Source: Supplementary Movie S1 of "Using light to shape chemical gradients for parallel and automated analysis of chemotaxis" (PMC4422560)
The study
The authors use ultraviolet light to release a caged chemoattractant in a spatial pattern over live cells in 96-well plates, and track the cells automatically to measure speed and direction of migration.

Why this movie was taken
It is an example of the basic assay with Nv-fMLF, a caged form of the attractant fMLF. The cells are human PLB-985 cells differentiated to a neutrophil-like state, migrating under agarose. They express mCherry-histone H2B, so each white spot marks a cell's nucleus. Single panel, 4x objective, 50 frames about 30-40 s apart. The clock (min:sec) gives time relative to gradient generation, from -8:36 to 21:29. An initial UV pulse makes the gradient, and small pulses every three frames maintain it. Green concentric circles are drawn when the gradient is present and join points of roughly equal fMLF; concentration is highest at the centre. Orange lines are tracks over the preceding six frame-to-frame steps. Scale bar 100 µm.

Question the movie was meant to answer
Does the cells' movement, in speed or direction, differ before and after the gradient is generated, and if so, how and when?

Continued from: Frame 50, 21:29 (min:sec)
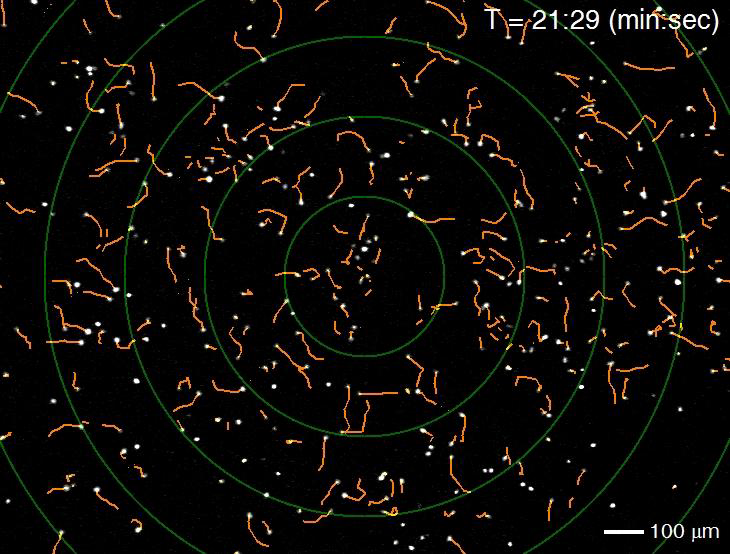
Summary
These neutrophil-like cells already crawl without a cue, probably through self-reinforcing Rac-actin fronts and myosin-driven rear contraction. From -8:36 to -0:37 their mean speed is steady near 6.5 µm/min and headings are unrelated; cells switch between running and pausing, and many stay still. UV uncaging then releases fMLF, which is known to activate FPR1; unequal receptor occupancy across a cell can bias where its front forms. An inward bias is detectable within about a minute (0:37-1:17) and clear by 5:11. Speed climbs more slowly, reaching about 15 µm/min by 10-12 min. The guided state then persists, consistent with the repeated pulses maintaining the slope, but the inward bias eases in the last two minutes. Steering is strongest beyond 400 µm and weak between 200 and 400 µm. Cells enter the innermost zone but also cross and leave it, so no clear accumulation develops there, although the visible field as a whole gains about a quarter more nuclei, mostly 400-600 µm out. The nuclear marker shows movement only; receptor activity and cell fronts are inferred.

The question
Yes, both change. Direction: mean inward drift beyond 200 µm is about 0 before uncaging, 2 µm/min at 0:37-1:17, 5 by 5:11, 7 at 10-13 min and 4.4 in the last two minutes. About 60-65% of moving steps then point within 60° of the centre, against a third by chance. Speed: the mean rises from 6.5 to 9.5 µm/min by 2:34, 12 by 5:11 and about 15 by 10-12 min; the fastest steps rise from about 22 to 33. Part of this is recruitment: of 84 long-tracked cells that were still before, 30 later moved. In the companion movie, uncaging ATP stopped cells at the highest dose and gave no comparable lasting speed rise at lower doses, so UV pulses alone are an unlikely cause. A UV control without caged attractant would still be needed.

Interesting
1. Cells do not settle at the centre, even at 21:29: two cross it and move on. A shallow slope, near-saturated FPR1 or desensitization could let them lose guidance. I am confident about the exchange, not its cause. Lower fMLF doses with the same relative slope, or a desensitization-resistant FPR1, would separate these.

2. Of the 84 cells still at baseline, 47 stay within about 12 µm of one position afterward too, some near the centre. They may be undifferentiated, receptor-poor or dying. The immobility is clear; the cause is open. FPR1 and CD11b staining, a viability dye and calcium imaging after fMLF could distinguish them.

3. Cells gather away from the centre: a small group on the right by about 12-14 min, and one at upper left that grows from at most one nucleus at 15 min to about ten at 21:29. Most arrivals were inward runners, but one travelled more than 200 µm outward to join. Differentiated HL-60 cells, the parent line of PLB-985, can swarm, and blocking LTB4 receptors delays this (PMC7804120), so local relay is plausible; crowding or overlapping cells are alternatives, and my confidence in the cause is low. An LTB4-receptor blocker and higher magnification would test this.

